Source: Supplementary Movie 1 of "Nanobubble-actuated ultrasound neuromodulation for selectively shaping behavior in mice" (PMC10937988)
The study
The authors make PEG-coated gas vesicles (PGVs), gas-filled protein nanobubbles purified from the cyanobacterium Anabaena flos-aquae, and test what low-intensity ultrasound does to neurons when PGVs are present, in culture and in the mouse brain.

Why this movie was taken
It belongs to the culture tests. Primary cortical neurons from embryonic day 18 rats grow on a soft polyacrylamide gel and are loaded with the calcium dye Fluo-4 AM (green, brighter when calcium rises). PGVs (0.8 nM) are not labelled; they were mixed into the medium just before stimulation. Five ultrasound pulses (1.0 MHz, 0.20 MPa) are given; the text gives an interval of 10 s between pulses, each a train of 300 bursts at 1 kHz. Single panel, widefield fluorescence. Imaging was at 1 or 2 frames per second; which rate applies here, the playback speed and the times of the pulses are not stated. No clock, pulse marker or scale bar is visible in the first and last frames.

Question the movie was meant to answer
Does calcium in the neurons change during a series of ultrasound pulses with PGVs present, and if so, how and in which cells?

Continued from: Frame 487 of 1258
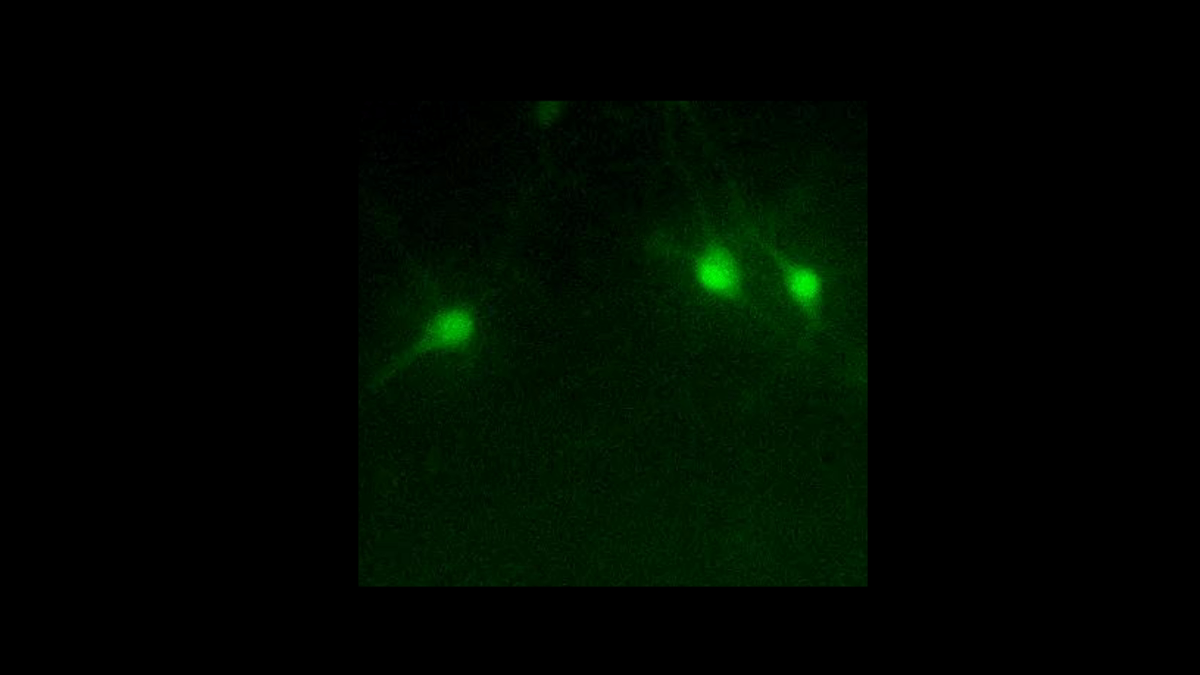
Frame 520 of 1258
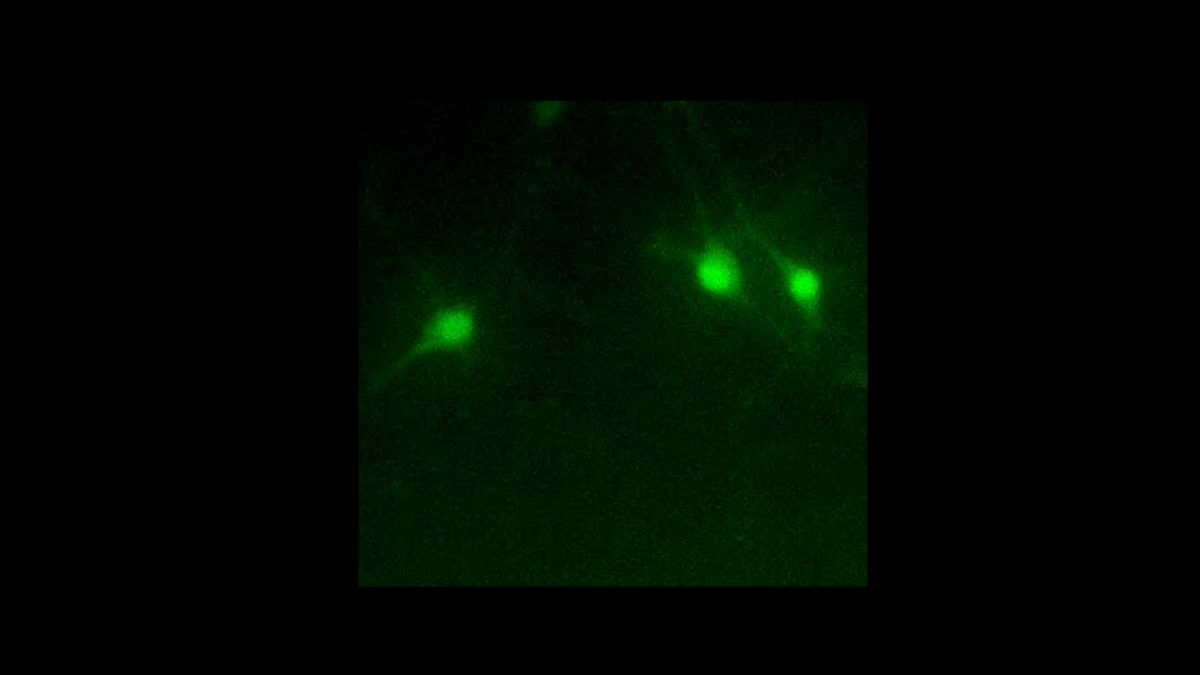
The neurons respond to a fourth ultrasound pulse: with the "US ON" label, Fluo-4 in the three somata climbs within one camera image from about 12 to 16% above rest to 18 to 24%, and the edge cell rises as well. The spacing again fits 10 s.

The steps are getting smaller while the peaks stay nearly constant, because each pulse now starts from a higher floor. Each pulse is therefore bringing the cells back to about the same level rather than adding a fixed amount. Calcium-dependent channel inactivation, faster extrusion at higher calcium or a flattening dye response could each set that limit; loss of PGVs or exhausted stores would be expected to lower the peak, and it has not dropped. In a related study with uncoated gas vesicles, calcium-free medium removed about three quarters of the response and emptying the stores only about a quarter (PMC8564444), so entry across the plasma membrane is probably the main source here too.

The processes above the close pair vary in sharpness without a clear step at the label, so they give no separate evidence about neurites.

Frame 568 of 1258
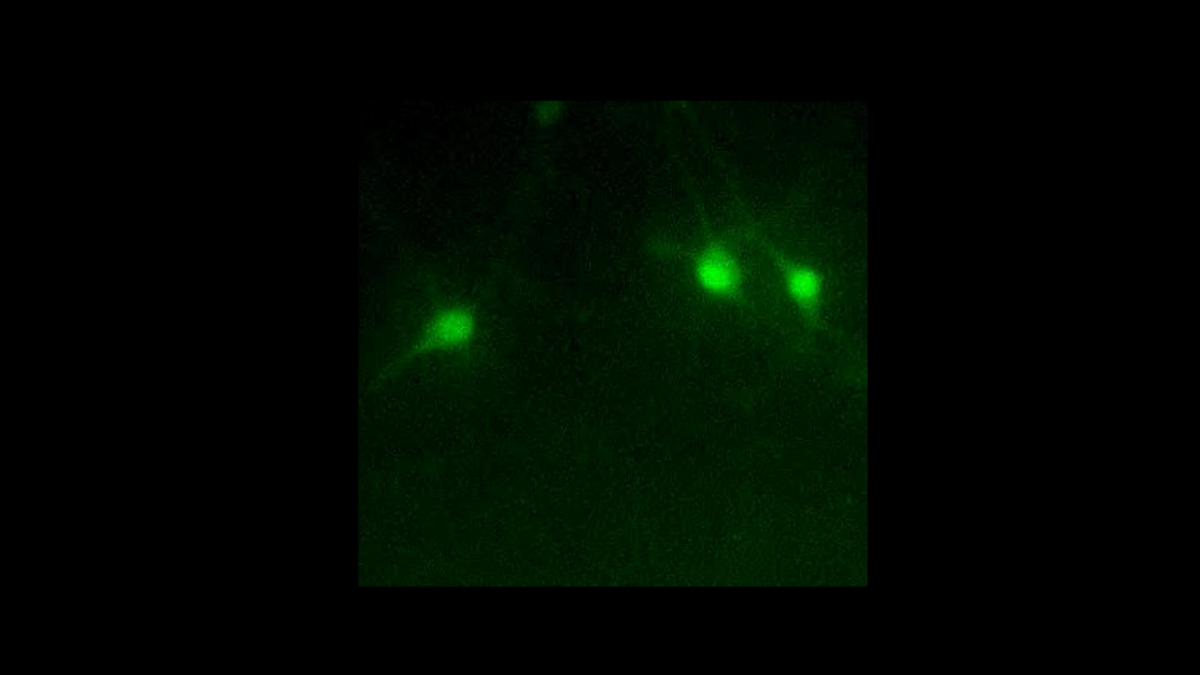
The neurons clear part of the fourth rise: over about 6 s Fluo-4 in the three somata falls from about 18 to 22% above rest to 15 to 17%, with no new "US ON" label. The isolated neuron loses most, while the close pair gives up only a few per cent, less than it shed over the same time after the third pulse.

The widening residue suggests that clearance is falling behind entry as pulses accumulate. Mitochondria offer one possible explanation: in other neurons they take up calcium during a large load and release it slowly afterwards, which can hold cytosolic calcium up for tens of seconds without continued firing. A sodium load that weakens sodium–calcium exchange would act in the same direction. Fluo-4 cannot separate these from a small persistent influx; removing external calcium during the fall would help.

The fine processes above the close pair soften and sharpen irregularly, which does not look like the smooth fall of a calcium transient and is probably image quality.

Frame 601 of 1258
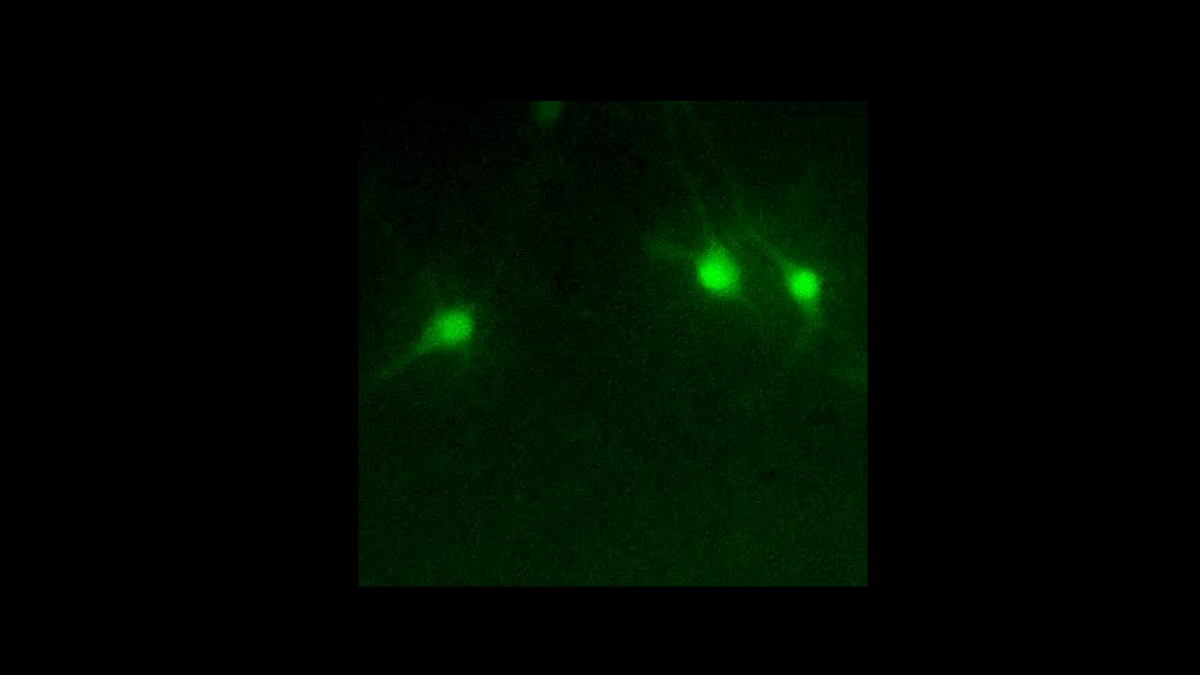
The neurons respond to a fifth ultrasound pulse: as the "US ON" label shows, Fluo-4 in the three somata rises within one camera image from about 15 to 18% above rest to 19 to 24%. The edge cell's step is the smallest so far and barely clears its flicker. The somatic step is also the smallest of the series, yet the peak still matches or slightly exceeds the earlier ones, because the cells had not finished clearing the fourth rise.

All five labelled pulses have thus been followed by a rise in all three clear neurons, each within about a second. If the first label marked the first pulse, the planned series is complete, some 40 s after it began. The reliability argues against run-down of the channels or loss of PGVs at this pressure. What happens next tests clearance: without further pulses, a return to rest would show that the raised floor was only unfinished recovery, whereas a lasting elevation would point to continued influx, slow mitochondrial release or impaired extrusion.

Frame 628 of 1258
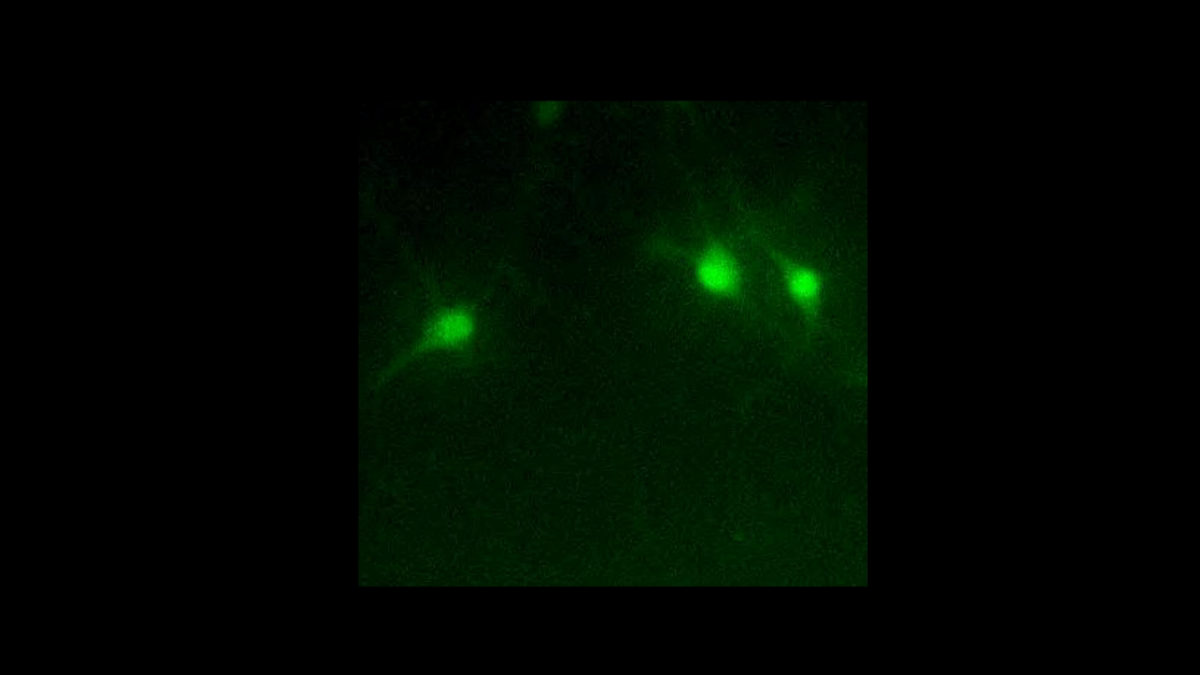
The neurons begin to clear the fifth rise: about 4 s after the pulse, Fluo-4 in the three somata has eased from 19 to 24% above rest to about 17 to 21%. The edge cell does not yet dim clearly. The fall is present in every clear neuron but shallower than after the first pulse, when 4 s removed considerably more.

Slower clearance after repeated pulses is what a growing load would produce. Sodium–calcium exchange is one possible reason: in other neurons, sodium entry and depolarization weaken this exporter or even reverse it, so repeated opening of cation channels could slow calcium export. Mitochondrial release could do the same. Fluo-4 does not report sodium, so this remains a guess. The processes above the close pair soften while their somata stay bright, which fits image-quality variation better than clearance from neurites. No new "US ON" label appears; a sixth one would mean that my count of a completed five-pulse series is wrong.

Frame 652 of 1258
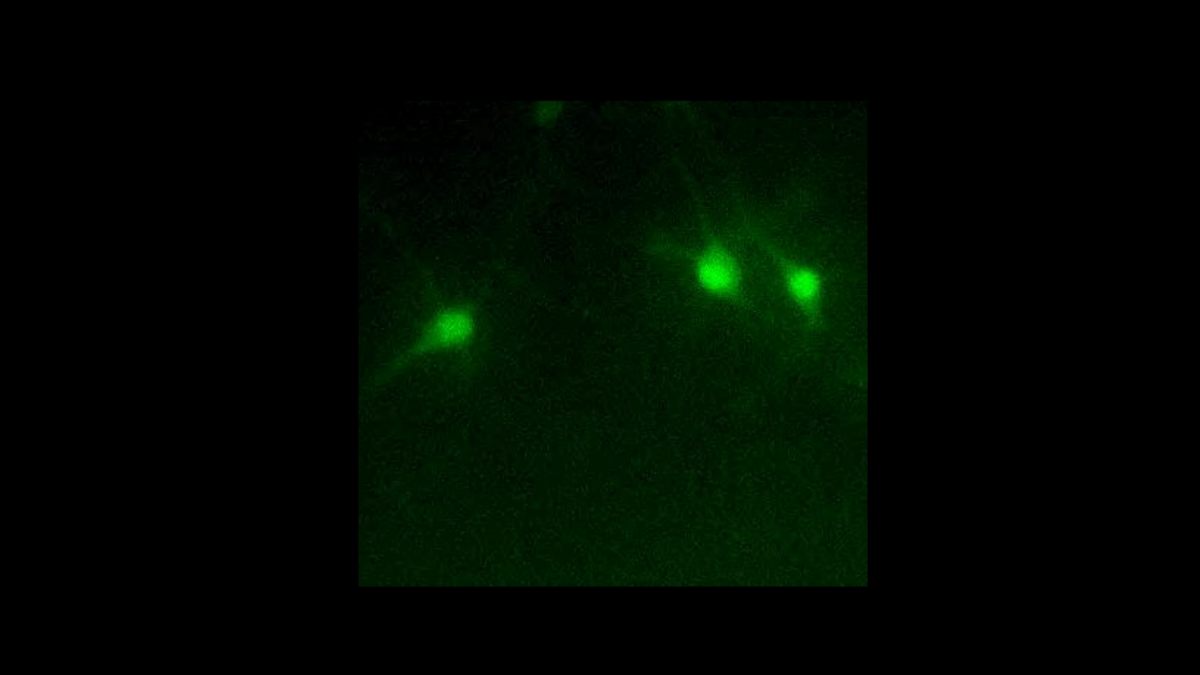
The neurons keep clearing calcium slowly about 7 s after the fifth pulse: Fluo-4 in the three somata stands at about 16 to 20% above rest, with the isolated neuron falling a little further. The edge cell drops more clearly here, by more than its usual flicker, so it too is now recovering. The processes above the close pair sharpen and then soften without a matching somatic change, so this is no sign of calcium moving along neurites.

The isolated neuron rises and falls in step with the close pair, so the response does not depend on having a neighbouring soma. It could arise within each cell, as channel opening by local force would, or reach all of them through their network. In other cortical cultures given ultrasound alone, blocking glutamate receptors barely changed the response (PMC8789820), which favours the first, but only the same test with PGVs would settle it. No "US ON" label appears, but a sixth pulse at the same spacing would not be due yet.

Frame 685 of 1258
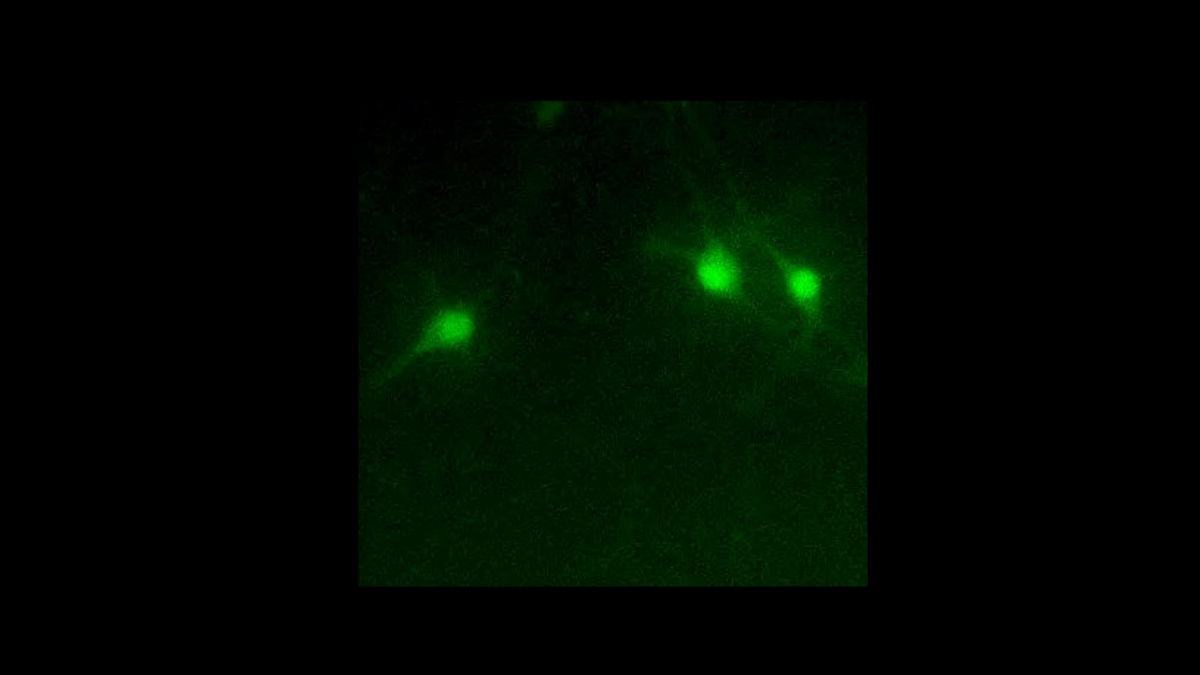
The neurons barely change between about 7 and 11 s after the fifth pulse: Fluo-4 in all three somata holds near 16 to 20% above rest, within its flicker, and the edge cell eases only slightly. The first, quicker part of the recovery is over and a slow tail has begun. The nearby processes sharpen and soften without any signal travelling along them.

A sixth pulse at the earlier spacing would fall at about this time, but no "US ON" label is seen and no new calcium step appears. This supports a completed five-pulse series, and it is an informative contrast: at this point after each of the first four pulses the cells jumped, and now, without a pulse, they do not.

The tail stands higher than the level reached in the same time after the first pulse, about 9 to 13%. Stacked rises have therefore left a residual load, or slowed its removal. Slow mitochondrial release, a lingering small influx and weakened extrusion remain possible.

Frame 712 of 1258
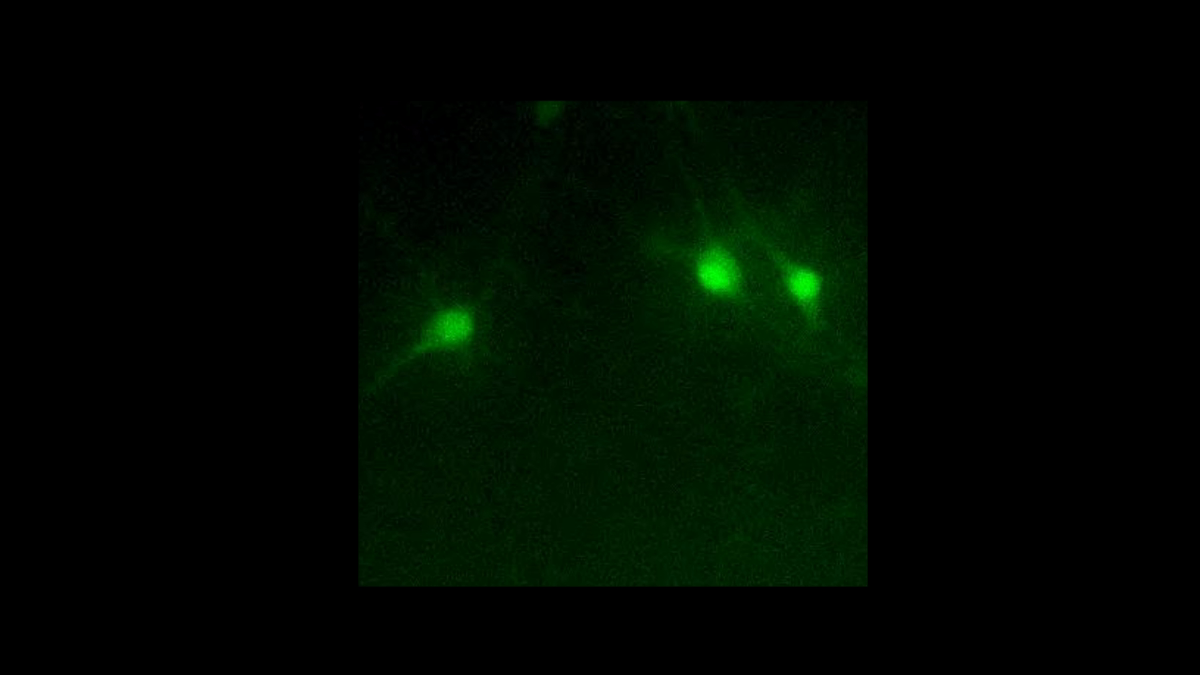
The neurons carry a slowly shrinking calcium load about 14 s after the fifth pulse. The isolated neuron clears a little more, from about 20 to 17% above rest, while the close pair holds near 16 to 17% and the edge cell's small change stays within its flicker. No "US ON" label or new step appears. The processes around the close pair again come and go without any matching change in their somata.

The pause has now outlasted the gap between pulses, and no cell has risen again. This strengthens the case that the earlier regular rises were driven by ultrasound rather than by a network rhythm that happened to repeat every 10 s. The cells differ in pace: the isolated neuron recovers ahead of the close pair. It may have a larger surface for its volume or receive less drive from neighbours, but one cell cannot distinguish these.

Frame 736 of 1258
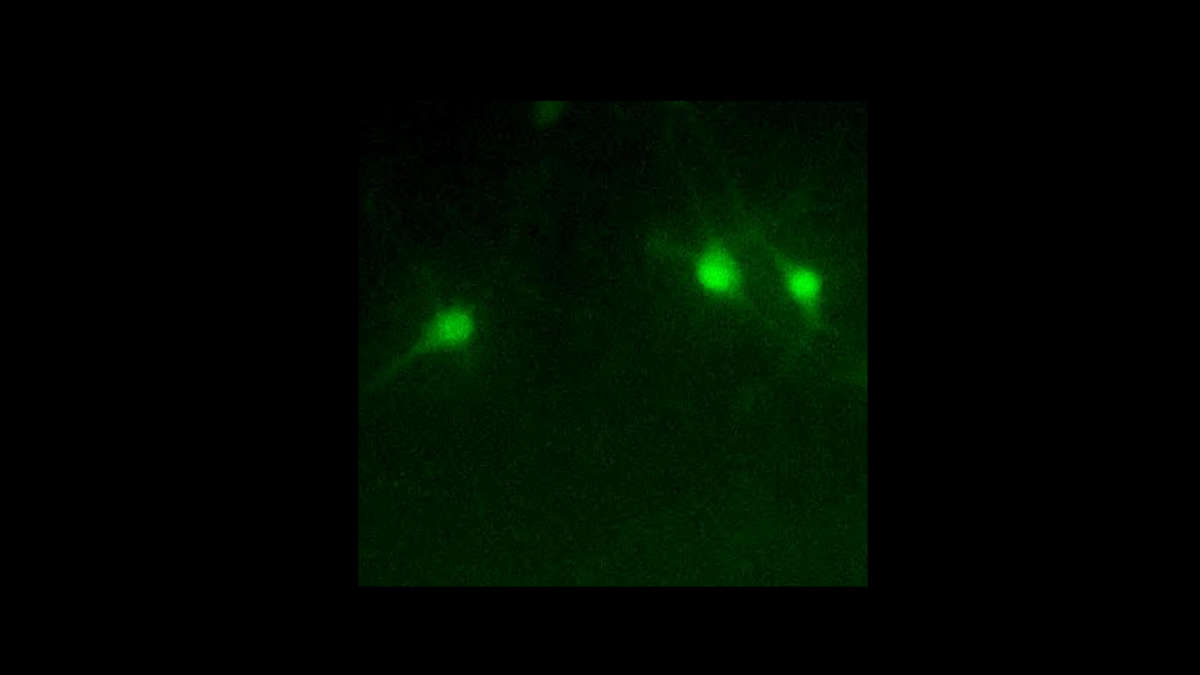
The neurons pause in their recovery about 17 s after the fifth pulse: Fluo-4 in the three somata holds at about 16 to 17% above rest across this short interval, and no new "US ON" label or step appears. The close pair's processes and the isolated neuron's taper soften by the end without a matching somatic change, so this is not evidence of clearance from neurites.

The slow tail limits what dye saturation can explain. Fluo-4 has already dimmed from the peak in every clear neuron, so it is reporting changes, yet the signal is still well above rest long after the few seconds neurons commonly need to clear calcium from brief spiking. Saturation may compress the true peaks, but slow release from stores, a small continued entry or slowed extrusion is probably needed to hold the tail up. The movie does not show which.

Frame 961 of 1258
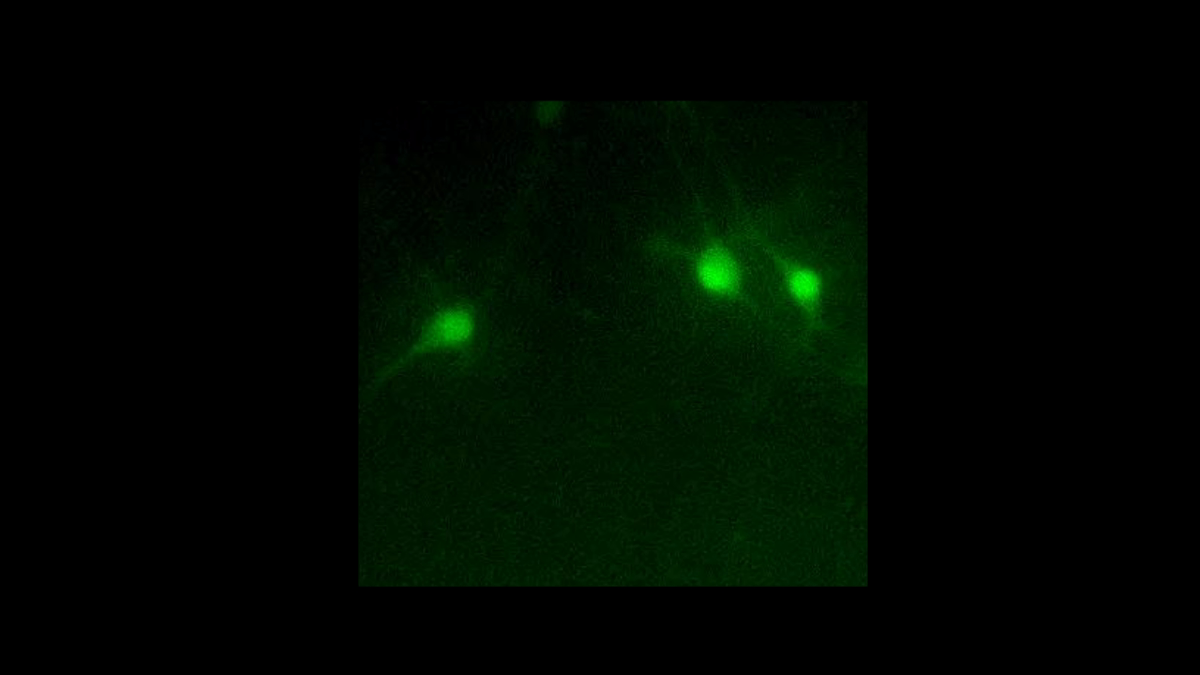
The neurons continue to lower their cytosolic calcium, but very slowly: by roughly 44 s after the fifth pulse Fluo-4 has drifted from about 16 to 17% above rest to 14 to 15% in the three somata, and the edge cell dims gradually too. No "US ON" label or new rise appears in this long stretch.

A tail lasting tens of seconds is much slower than the falls seen between pulses. Mitochondria returning stored calcium would give such a slow, declining signal, and so would a small leak that is gradually closing; a permanent failure of extrusion fits less well, since the level is moving down. Lasting calcium overload is a concern in neurons, but these somata show no swelling, blebbing or dye loss.

The cell-free background, which stepped up with each pulse, stays level while the cells dim, so the decline is not a general loss of light. Bleaching of the dye within the cells could mimic part of it; at rest, before any pulse, the somata lost at most about 1% in 25 s, so bleaching may contribute.

